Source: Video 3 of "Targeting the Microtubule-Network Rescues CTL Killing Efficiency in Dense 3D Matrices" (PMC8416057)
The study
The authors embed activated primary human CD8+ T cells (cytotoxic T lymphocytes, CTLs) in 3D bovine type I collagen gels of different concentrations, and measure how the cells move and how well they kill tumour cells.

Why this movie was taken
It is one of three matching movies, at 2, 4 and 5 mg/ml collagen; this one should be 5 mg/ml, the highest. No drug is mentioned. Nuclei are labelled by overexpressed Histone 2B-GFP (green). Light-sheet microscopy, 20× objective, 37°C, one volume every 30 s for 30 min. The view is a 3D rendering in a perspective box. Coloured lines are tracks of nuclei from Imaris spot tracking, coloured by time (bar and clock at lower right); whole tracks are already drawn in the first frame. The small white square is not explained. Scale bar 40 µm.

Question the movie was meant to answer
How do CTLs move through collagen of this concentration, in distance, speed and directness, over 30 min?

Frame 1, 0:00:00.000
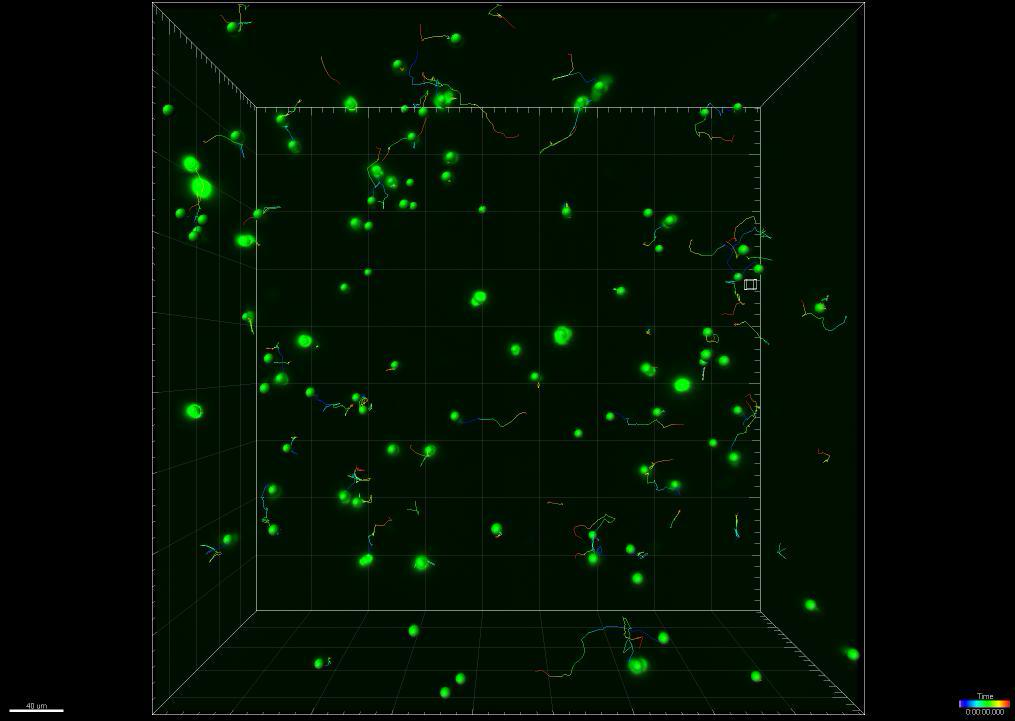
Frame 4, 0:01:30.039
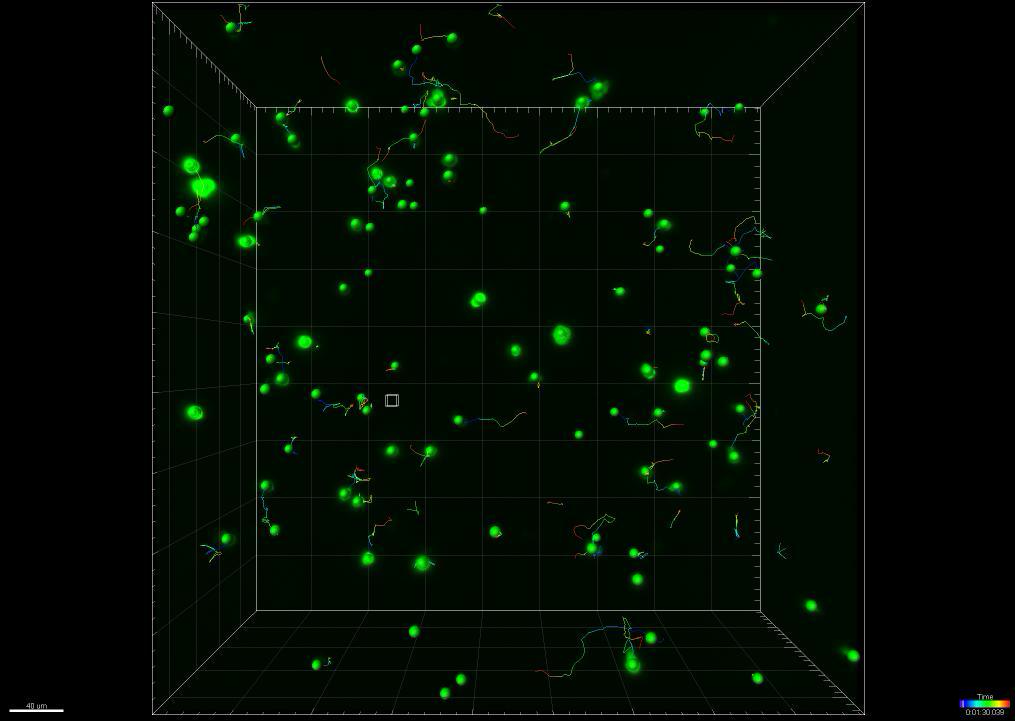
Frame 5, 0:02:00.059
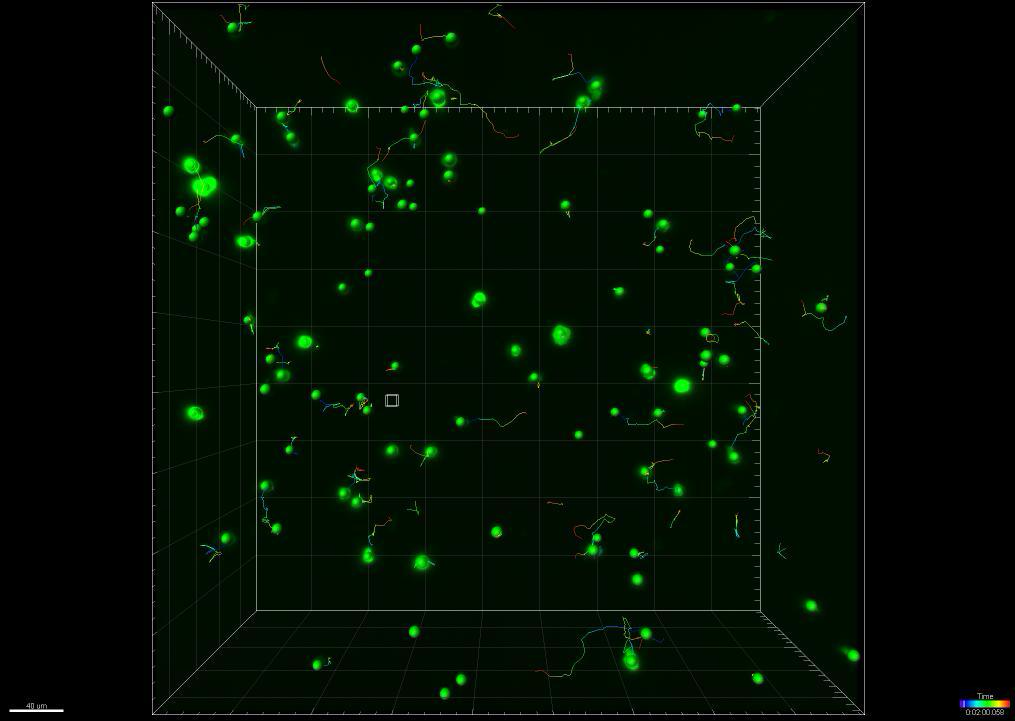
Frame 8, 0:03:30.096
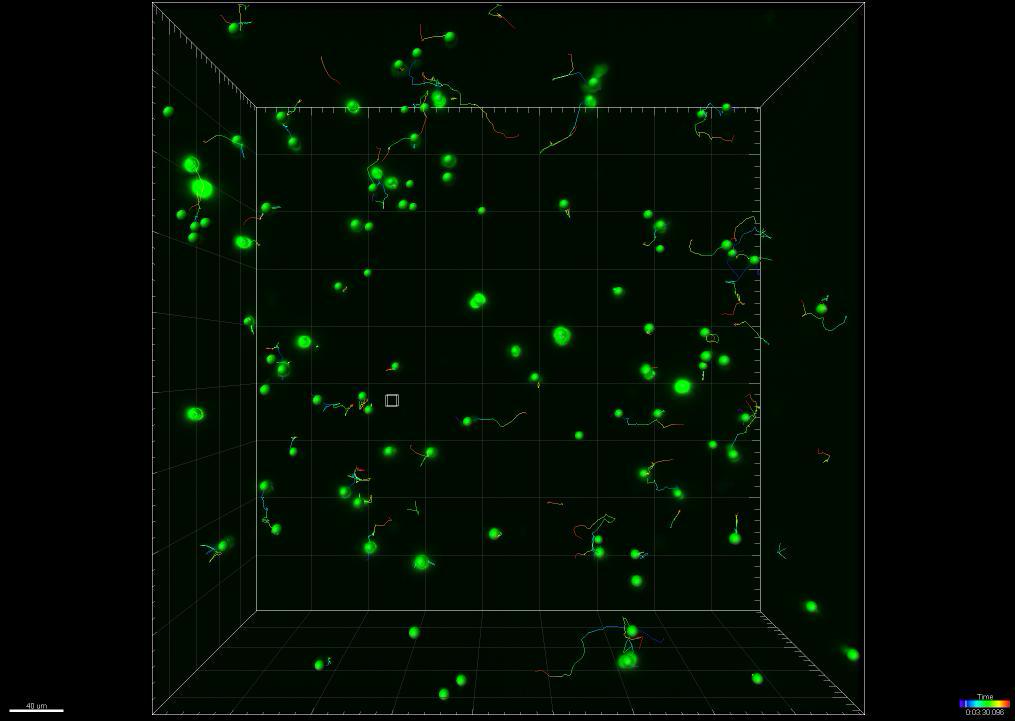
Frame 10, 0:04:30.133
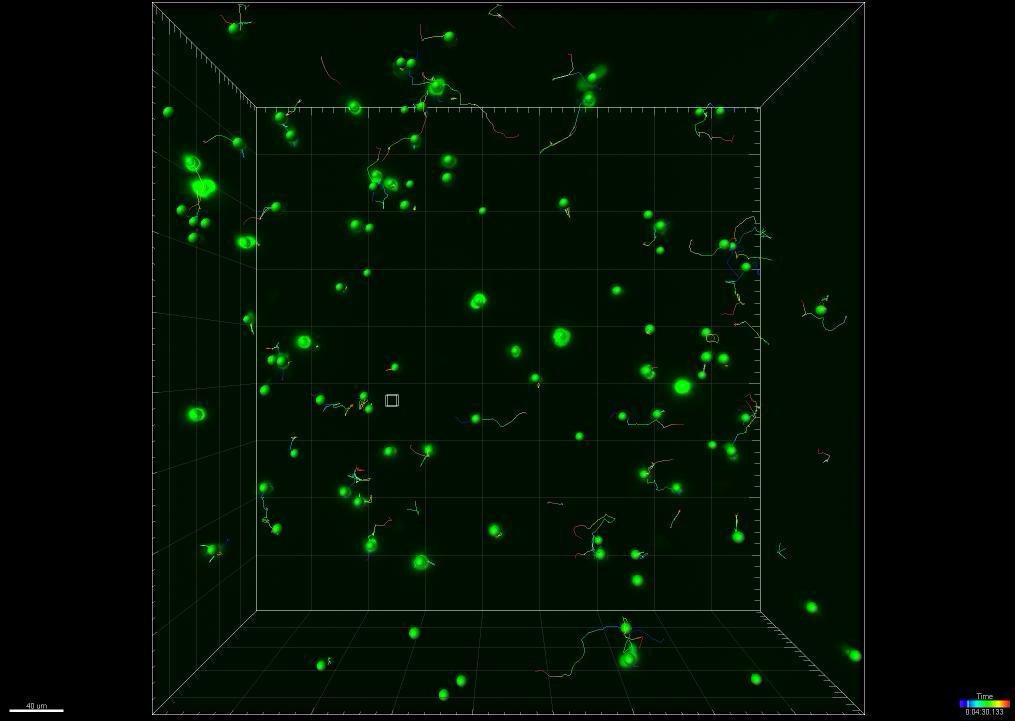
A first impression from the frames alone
Direction is kept across pauses lasting minutes. Frames: this cell stalls repeatedly (long stall after about frame 10, others around frames 27-36 and between later steps). Each restart continues along the same gently bending track toward the same side, with no visible backtracking. Inference: if a pause meant full loss of polarity, restarts should often point elsewhere. Kept direction suggests that the front-rear axis survives the stall, or that an aligned channel leaves only one way on. This separates barrier-type pauses from polarity-loss pauses, which the notes left open, and it contrasts with the upper bright nucleus, which reversed after its stall.

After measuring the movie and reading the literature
Stalled T cells partly keep their heading
In dense collagen one T cell stalled three times and each time went on towards the same side; across 77 such pauses in 36 cells 55 ended with a turn below 90 degrees and 15 with a near about-turn, so heading is kept only in part and what keeps it is not shown.

What is not shown comes first. The movie has no polarity label, no collagen signal and no readable depth, so neither a surviving front-rear axis nor a channel can be tested. The one test of route guidance that could be run failed: after long pauses that end in near-reversal, the way back lies closer to the way in than its mirror image in 10 of 15 cases (p=0.12).

The cell itself is real. Independent tracking shows it moving about 71 px in bursts. Three of three completed pauses are followed by motion towards the same side, with turns of about 25, 38 and 70 degrees, and it never goes back. The third turn is a clear V, not a gentle bend, and the first stall includes creep. Drift and neighbour swaps do not explain it. As one cell chosen for its straight track it proves little: three turns below 90 degrees occur by chance once in eight.

In the population, 55 of 77 pauses of two minutes or more, in 36 isolated mobile cells, end with a turn below 90 degrees. Mean cosine is 0.26 (0.05 to 0.45) against about zero for random directions. Videos 2 and 1 agree: 55 of 71 and 56 of 77. Retention is partial: 22 of 77 turn by 90 degrees or more and 15, in 11 cells, nearly reverse. Brief slow-downs keep direction better (0.50). That loss has the same sign in nine of nine settings, but its interval reaches zero in six, and pauses of four minutes or more are no worse (0.30).

Single-cell views point both ways. In Video_7 the microtubule focus stays at the rear; in Video_6 the actin-rich side moves around the nucleus. The upper nucleus retraces its path, but this is one cell. The claim that kept direction separates barrier pauses from polarity-loss pauses is not supported.

The paper plots displacement, velocity and per-cell persistence and fluctuating speed with nuclear shape. I found no direction across pauses in the passages, figures or supplement text seen. Nearest known work: T cells go straighter when fast and turn around when slow, and lung T cells show stop-and-go motion with a turning peak near 160 degrees. Only the pause-resolved count in collagen is new. A possible excess of reversals at 5 mg/ml is post hoc, from one movie per density. I rate this as a modest new case of a known kind.

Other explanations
1. Front-rear axis survives the stall: about 45% as a contributor. For: in Video_7 (4 mg/ml, 1 cell) the microtubule focus stays at the rear as the cell advances (by eye). Against: in Video_6 (5 mg/ml, 1 cell) the actin-rich side moves around the nucleus as the cell changes direction; 15/77 pauses end in near-reversal. Test needed: polarity label during pauses; cannot be run.
2. Gel route constrains the cell: about 35% as a contributor. For: 1 upper nucleus retraces its path; mean cos 2theta 0.21 (CI 0.01 to 0.40). Against: over all reversals after long pauses, the return is closer to the inward path than its mirror image in only 10 of 15 (11 cells), median 4.2 against 5.1 px, p=0.12; Video_2 2/6, Video_1 4/5. A persistent walk also gives positive cos 2theta. Test needed: collagen imaging; cannot be run.
3. Chance in a chosen cell: three turns below 90 deg happen 1 time in 8; about 25% for the single cell, but not for the population. Mean cosine is -0.20 in cells with net movement under 20 px and 0.54 at 40 px or more; this split is circular and shows the selection.
4. Pauses are depth motion or creep: 15-20% for one or more focal pauses; creep seen, depth untestable.
5. Drift or identity swap: under 3%.

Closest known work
Nearest: PMC10672806 (opened): T cells in mouse tissues; slower cells turn more; lung T cells show stop-and-go motion and a turning peak near 160 deg. Same: speed-turning link and near-reversals. Differs: in vivo, step angles, not across pauses.
PMC7237209 (opened): zebrafish T cells go straighter in fast periods, slow cells tend to turn around. This predicts the present result; no angle across pauses in passages read.
PMC5747518 (opened): Orai1/Ca2+ pauses in human T cells; fewer pauses go with straighter paths. Cause of pauses, not direction across them.
PMC6650390 (opened): NK cells alternate arrest and directed motion in collagen.
PMC6627020 (opened): HT1080 nuclei negotiate pores slowly, then jump forward; barrier-type slow-downs.
PMC6514199 (opened): CD4 T cells arrest more and turn often in dense collagen.
PMC3349720 (abstract only): locusts change direction more after longer pauses.
Left as new: only the turning angle measured across minute-long pauses of CTLs in collagen (10 searches, open literature only).

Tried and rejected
First null (permuting each cell's own step directions) keeps the cell's net drift, so it is no null for direction; against it long pauses were less aligned than the null (42 and 48% below 45 deg class: 40% against 48%). Replaced by random directions and cross-cell re-pairing, overlapping pauses removed. Nine pause/exit radii tried. General path retracing tested against a mirror null and not shown: the gel-route reading was lowered from 55% to 35%. Long-pause alignment in Video_1 for 4 min or more has an interval including zero (0.21, -0.04 to 0.46). Claim that kept direction sorts barrier pauses from polarity-loss pauses: rejected as untestable here.

